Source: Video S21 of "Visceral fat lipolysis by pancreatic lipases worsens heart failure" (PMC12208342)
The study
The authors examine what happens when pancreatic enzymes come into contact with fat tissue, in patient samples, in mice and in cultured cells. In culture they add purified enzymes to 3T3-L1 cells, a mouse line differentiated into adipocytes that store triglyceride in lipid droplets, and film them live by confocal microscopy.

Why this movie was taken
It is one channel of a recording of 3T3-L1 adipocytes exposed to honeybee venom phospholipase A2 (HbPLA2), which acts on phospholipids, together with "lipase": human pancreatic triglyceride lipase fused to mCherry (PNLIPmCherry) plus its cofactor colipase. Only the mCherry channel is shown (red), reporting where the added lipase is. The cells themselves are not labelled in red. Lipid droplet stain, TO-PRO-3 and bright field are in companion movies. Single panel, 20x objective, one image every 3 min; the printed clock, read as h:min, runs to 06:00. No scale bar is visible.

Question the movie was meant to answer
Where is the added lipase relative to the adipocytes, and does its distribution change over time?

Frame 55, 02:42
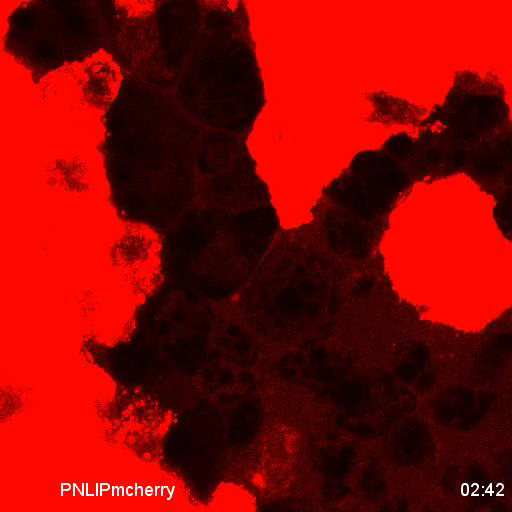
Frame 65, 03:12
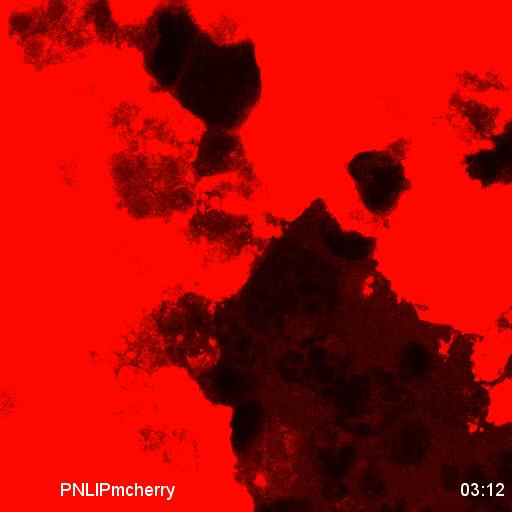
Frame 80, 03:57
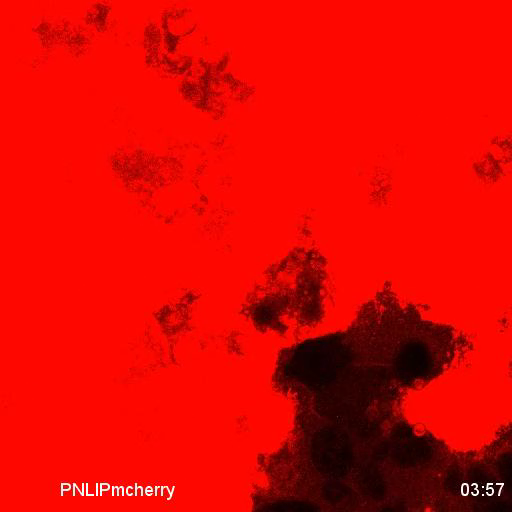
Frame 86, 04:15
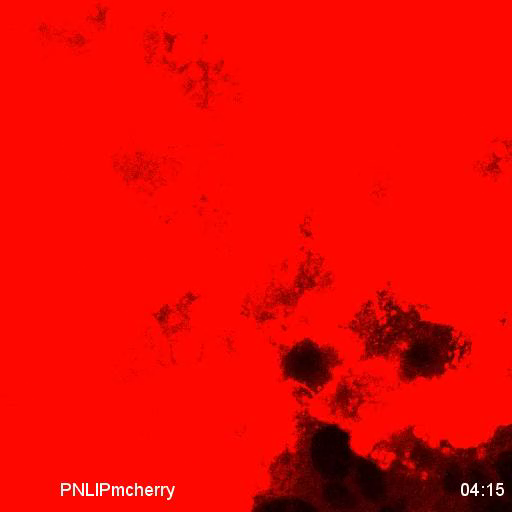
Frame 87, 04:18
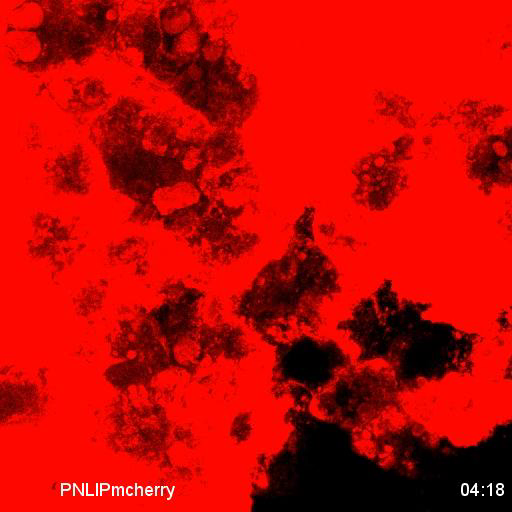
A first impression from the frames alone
The lipase front stalls at a cell-free gap while it advances through packed adipocytes. Frames: the edge bordering open medium is near its final position by about 02:39. It stays there, becoming ragged and beaded, to about 04:18, while fronts elsewhere cross several adipocytes. The last black gaps at 05:48-06:00 also lie in this area. Inference: the front probably needs cells as fuel, each failing adipocyte supplying the fat and fatty acid that injures the next, and open medium dilutes the signal. Freely flowing oil should have crossed the gap sooner. This bears on the main ambiguity in the notes, relay between cells versus oil spreading over them.

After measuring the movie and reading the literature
Lipase front waits at a bare gap
In one film, a bright lipase sheet left by dying fat cells tends to fill each cell's outline at once and waits more than an hour at one cell-free gap, but it also waits beside living cells and covers over half of the other measurable bare patches quickly.

What cannot be settled comes first. No channel reports fatty acid, no gap of known width was made, and the treatment was filmed in one available field. The inference that fat from one dying cell injures the next, and that open medium dilutes it, is therefore untested.

The stop itself is real, at one gap. The bright lipase edge leaps about 20 px in a single frame, 50 to 51, then hardly moves until frame 69 on one line and mostly until 86 on another. Drift is at most 2 px, and granular material in bright field ends at about the same place. Display scaling changes fall outside this window.

The companion channels alter its meaning. Early in the film, cells show as dark shapes in lipase-bright medium. The leap mainly covers such dark shapes, a flat droplet-poor cell and a round cell, and stops in front of open medium. Across the field, 28 of 37 evaluable cell outlines filled more synchronously than the same outline shifted nearby, whereas cell-free patches did so in 11 of 24, which is chance. The front thus tends to step by cell. After frame 51, pixels ahead of the edge are invaded less often if cell-free (0.41 against 0.66), and the longest-dwelling edges lie mostly in medium.

Several measurements go against a gap barrier. Thirteen of 24 evaluable bare patches filled within 6 frames, and six took 15 or more, against two of 37 cells; unfilled areas are missing from this count. Six of 10 long-dwelling edge stretches are not mainly in medium. The edge waits 45-72 min beside living adipocytes. No difference between covered and free pixels is resolved before frame 51, and in a bright-field version bare pixels were not slower then. The gap is fully red by frame 109, and the last dark specks lie mostly elsewhere.

In the orlistat field red also spreads over bare ground and waits, in some rows but not others, where almost everything is slow.

The description favoured is a front that steps as cells fail and waits where none has failed or none exists. A limited film from each lysed cell would explain it at least as well as a fatty acid relay, so the reader's case against flowing oil does not hold.

The source paper shows lipase entry and droplet loss at fixed times and does not analyse a front. Halting at measured gaps is known for ferroptotic waves. What remains new is small: one lipase-marked example.

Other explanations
Mechanisms under the described pattern; they can overlap.
(a) Finite spread of fat, lysate or lipase film from each lysed cell: about 45%. For: leap then stop; film over bare ground that stops under orlistat; 13 of 24 bare patches fill fast. Against: the edge also waits 45-72 min beside live adipocytes, so cell resistance is needed too. The reader's argument that flowing oil would have crossed sooner does not exclude a limited or viscous film.
(b) Fatty acid relay diluted by open medium (the reader's): about 15%. For: slower invasion of cell-free pixels after frame 51; paper shows active lipase is needed for droplet loss (Figure 7D2, S17). Against: no fatty acid readout; most evaluable bare patches fill fast; waits at fat-laden cells; the leap covers droplet-poor cells.
(c) Cells failing on their own schedule under uniform PLA2, the front being partly apparent: about 20%. For: new separate foci (right mass, frame 41). Against: red growth is mostly contiguous (not counted).
(d) Too little lipase in the gap: under 5%; gap mCherry is steady at about 58-73, frames 20-70.
(e) Drift, focus or display: under 5%.
Remainder: other or mixed.

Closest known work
PMC11639682 (opened at its gap passages), nearest: ferroptotic death waves cross gaps of 35-118 um, halt in 5 of 10 at 120-200 um, always cease above 200 um. Same: a death front halting at cell-free gaps. Differs: ferroptosis and ROS, known widths, many gaps; here exogenous lipase plus PLA2, 1 gap, no scale.
PMC11947162 (opened in passages): ferroptosis spreads by contact and distance, a lipid bilayer bridge helps. Same: dependence on cell spacing. Differs: mechanism.
PMC12208342 (source, opened): same recording, spread not analysed.
PMC13440254 seen only in search results.
Left as new: only the description of a lipase-mCherry front in adipocytes that steps by cell and waited at one gap. Searches found no other lipase front, within openly licensed titles and abstracts.

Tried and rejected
- Gap as a general barrier: rejected by counts (13 of 24 bare patches fill in 6 frames or fewer; 6 of 10 long-dwell stretches not mainly in medium).
- Gap as the unique long stall: rejected; another site with waits of 15 frames or more is 80% droplet-bearing (x233-261, y11-102).
- Bright-field SD cut of 7 for bare pixels: too strict. Redone at 12, 16, 20, where bare pixels at frames 42-51 were invaded no more slowly than droplet-bearing ones (0.70-0.76 against 0.61), then with early mCherry exclusion.
- Fill times of large merged patches: not comparable; redone with split units.
- Raw threshold after frame 86: display change.
- Micrometres: no scale bar.
- HbPLA2-alone movies not opened (limit of five; no lipase there by design).

